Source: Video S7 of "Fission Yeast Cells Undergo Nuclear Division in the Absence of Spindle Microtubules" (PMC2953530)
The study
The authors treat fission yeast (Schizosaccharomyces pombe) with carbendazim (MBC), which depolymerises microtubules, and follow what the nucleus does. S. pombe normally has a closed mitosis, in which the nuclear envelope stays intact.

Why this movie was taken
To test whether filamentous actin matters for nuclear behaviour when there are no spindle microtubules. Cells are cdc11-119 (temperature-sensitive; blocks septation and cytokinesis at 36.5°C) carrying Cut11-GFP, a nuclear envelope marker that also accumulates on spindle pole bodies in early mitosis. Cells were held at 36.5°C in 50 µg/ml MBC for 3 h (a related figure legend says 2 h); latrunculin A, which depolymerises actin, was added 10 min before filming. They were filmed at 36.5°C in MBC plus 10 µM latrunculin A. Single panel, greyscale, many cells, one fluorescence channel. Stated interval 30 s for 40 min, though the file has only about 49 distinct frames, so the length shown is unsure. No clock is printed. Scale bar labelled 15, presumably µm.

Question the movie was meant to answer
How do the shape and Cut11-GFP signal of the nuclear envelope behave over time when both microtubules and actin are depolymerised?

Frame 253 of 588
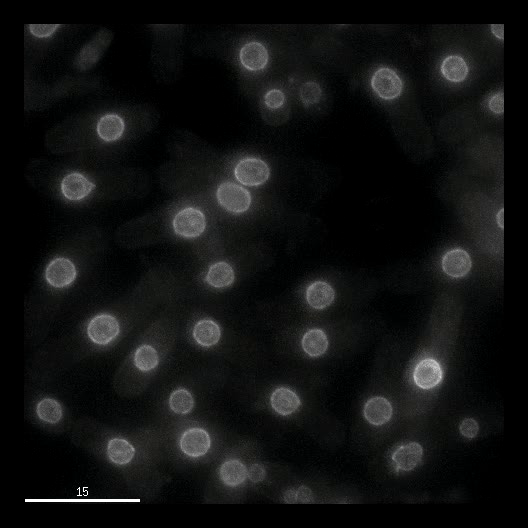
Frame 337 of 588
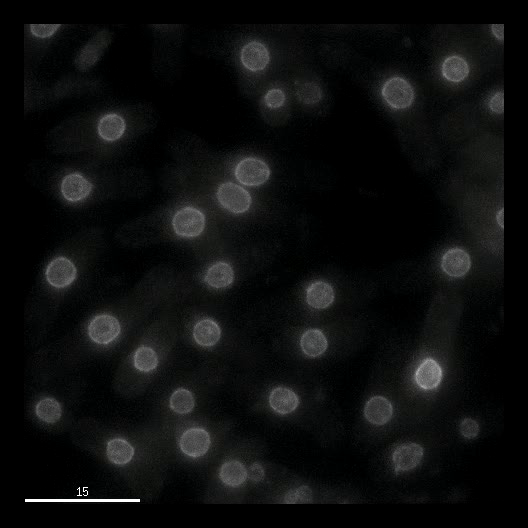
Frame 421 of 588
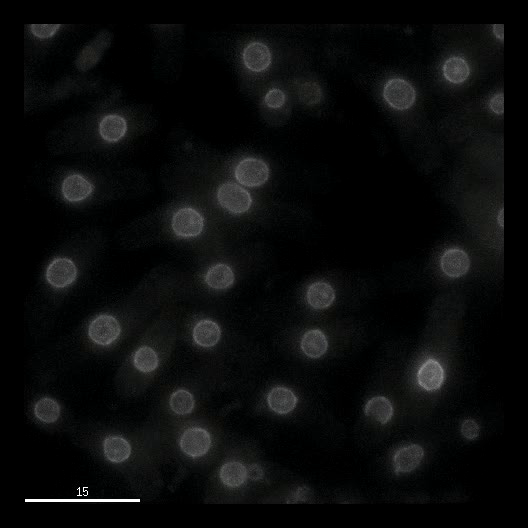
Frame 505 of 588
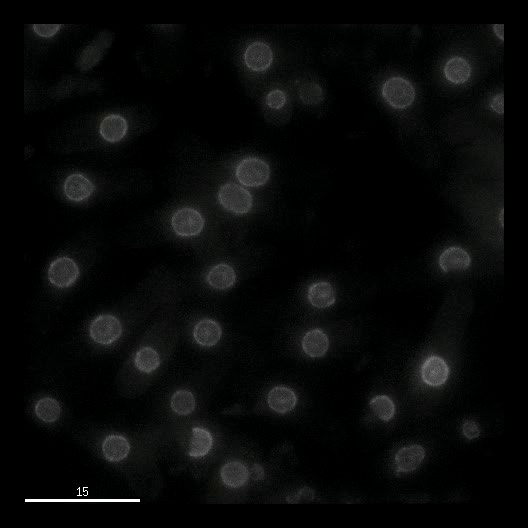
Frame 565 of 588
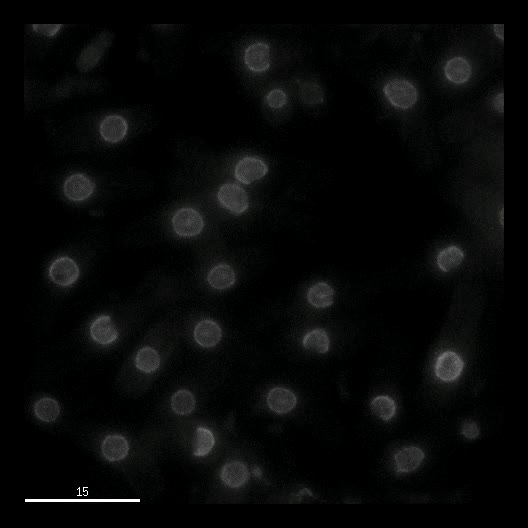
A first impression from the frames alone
Late, spreading one-sided indentation turns round nuclei into notched, cup-like or half-moon profiles. The frames show round nuclei losing one side of their outline at different times: first the nucleus beside the bright one, then the half-moon, then several more by the last exposures. None regains its earlier size. Earlier notes measured profile loss with little extra loss of total Cut11-GFP, so envelope protein is probably displaced or compacted. The background does not predict this form. Possible causes are a swelling or fusing vacuole pressing on the envelope, local envelope failure with collapse, loss of nuclear volume, or osmotic failure in stressed cells. The staggered, accelerating onset suggests cells crossing a cumulative threshold rather than responding together to drug addition.

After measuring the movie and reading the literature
Yeast nuclei lose their marker on one side
In one film of yeast lacking both microtubules and actin, 8 of 23 tracked nuclei lost a nuclear-envelope marker from one side, one after another; the paper's own figure shows one of them, and most of the marker appears to stay on the rest of the nucleus.

What could not be tested comes first: there is one colour, no z-stack, no single-drug or unfilmed Cut11 control and no second MBC + latrunculin movie. The cause and the fate of the missing membrane stay open.

What is seen is clear. With microtubules and actin removed, nuclei stay round for about two thirds of the film; then 8 of 23 tracked nuclei lose one side of their outline. The film has 21 main exposures. The nucleus beside the bright late arrival goes first, at exposure 15, the half-moon at 17, others at 19 to 21, the topmost, judged by eye, only in the last. Area falls to 0.60-0.95 of its earlier value in seven measured nuclei, against a median of 0.98 in 13 round ones. Sharp, unchanged neighbours argue against focus or bleaching.

The first reader called it indentation. Corrected by the round nuclei, affected nuclei keep a median 95% of their Cut11-GFP while losing a median 22% of their area; in all six with clear area loss GFP falls less than area, though 3 of 7 do lose slightly more than any round nucleus. Simple loss is therefore a poor description. In 5 of 5 faces measured, the new edge has no rim. That favours a Cut11-free face, but a simple simulation is split: the bite side fits an unlined face, or a lined one tilted strongly, while the opposite rim fits a lined flat face better. Four of 7 arcs also shrink.

I favour retreat of Cut11 from one patch of envelope, at about 40%. A pressing vacuole or other organelle is close behind, and local failure third. Light damage as a trigger is possible and untested; bitten and round nuclei bleached alike.

Four other movies show no half-moons, but each has only one to three cells and no latrunculin, so they are weak controls.

The source paper shows the effect. Fig 6C follows the half-moon nucleus of this very movie; its legend says Cut11-GFP is lost from 21 min until about half is gone. The text cites it only for the absence of ruffling. Left as new are the number of nuclei, the staggered timing and the retained signal. Beyond it, the nearest look-alike is budding yeast with saturated lipids, where membrane phases exclude pores and nuclei become semicircular; vacuole-moulded nuclei are nearest to the main rival. The finding is a modest correction to a legend, not a new phenomenon.

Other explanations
1. Dent pressed in by a vacuole or other organelle, envelope intact (about 32%). FOR: concave faces, 6 of 7 arc centres away from the bite (within drift), retained GFP, opposite-rim contrast in the simulation; vacuole-moulded nuclei in nocodazole-arrested budding yeast (PMC9375157). AGAINST: no rim on 5 of 5 faces measured; needs pore depletion at the contact or strong tilt in each.
2. Local envelope failure, collapse or osmotic shrinkage (about 18%). FOR: 4 of 7 arcs shrink, no recovery, small GFP loss in 3 of 7. AGAINST: 13 round nuclei in the same medium keep their area. No leakage marker.
3. True loss of Cut11-GFP from half the envelope as the main cause, the legend's wording (about 6%). AGAINST: GFP falls less than area in the six clear cases. FOR: a minor loss is measurable.
4. Tilt or loss of focus (about 3%). AGAINST: sharp remaining edges, unchanged neighbours, one-way.
Trigger, a separate question, untested: light damage is possible. Onset is late, and the nucleus that entered at about frame 225 stays round (n = 1). Against a dose difference: bitten and round nuclei had bleached alike by e10 (0.61, 0.63). Fixed MBC + LA cells in Fig 6B have compact DAPI masses, but DAPI would not show a Cut11-free patch. MBC, LA, heat and light cannot be separated.

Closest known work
NEAREST: PMC2953530 (source, opened). Fig 6C shows the same nucleus and calls it Cut11-GFP loss. Left as new: 8 of 23 nuclei, staggered onset, and GFP falling less than area.
PMC10495262 (opened, passages): budding yeast with saturated lipids; micron-scale NE phases exclude NPCs, with 'arc' NPC patterns and semicircular nuclei. Similar look; different species and cause.
PMC9375157 (opened, passages): nocodazole-arrested budding yeast; vacuole reshapes the nucleus. Supports rival 1; a different organism and no latrunculin seen in passages read.
PMC8967992 (opened, passages): S. pombe NPC density about 20% lower over the nucleolus and reduced near the SPB; much milder.
PMC7814194 (opened, passages): S. pombe cut7-22, Cut11-mRFP, 50 uM LatA at 36 C, filmed; minimal nuclear movement (n = 12); no half-moons mentioned in passages read; no MBC.
PMC9410708 (opened, passages): osmotic nuclear size; no LatA or one-sided indentation in the passages found.
PMC11430649 (abstract only): mild heat and membranes in TAG-deficient S. pombe.

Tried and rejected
Solidity as a bite score: barely changes, because half-moons are nearly convex. Size, starting brightness and bleaching as predictors of which nuclei are bitten: none separates them (area p = 0.15, brightness p = 0.70, bleaching 0.61 versus 0.63). Push direction: 6 of 7 away, within control drift. A vacuole or a surviving cap as a darker or brighter patch in the bite: only glare and faint haze, not decisive. Simulation: uncalibrated; bite-side rim favours an unlined face, opposite rim favours a lined flat one. Upper pair: merged, left out of the statistics.

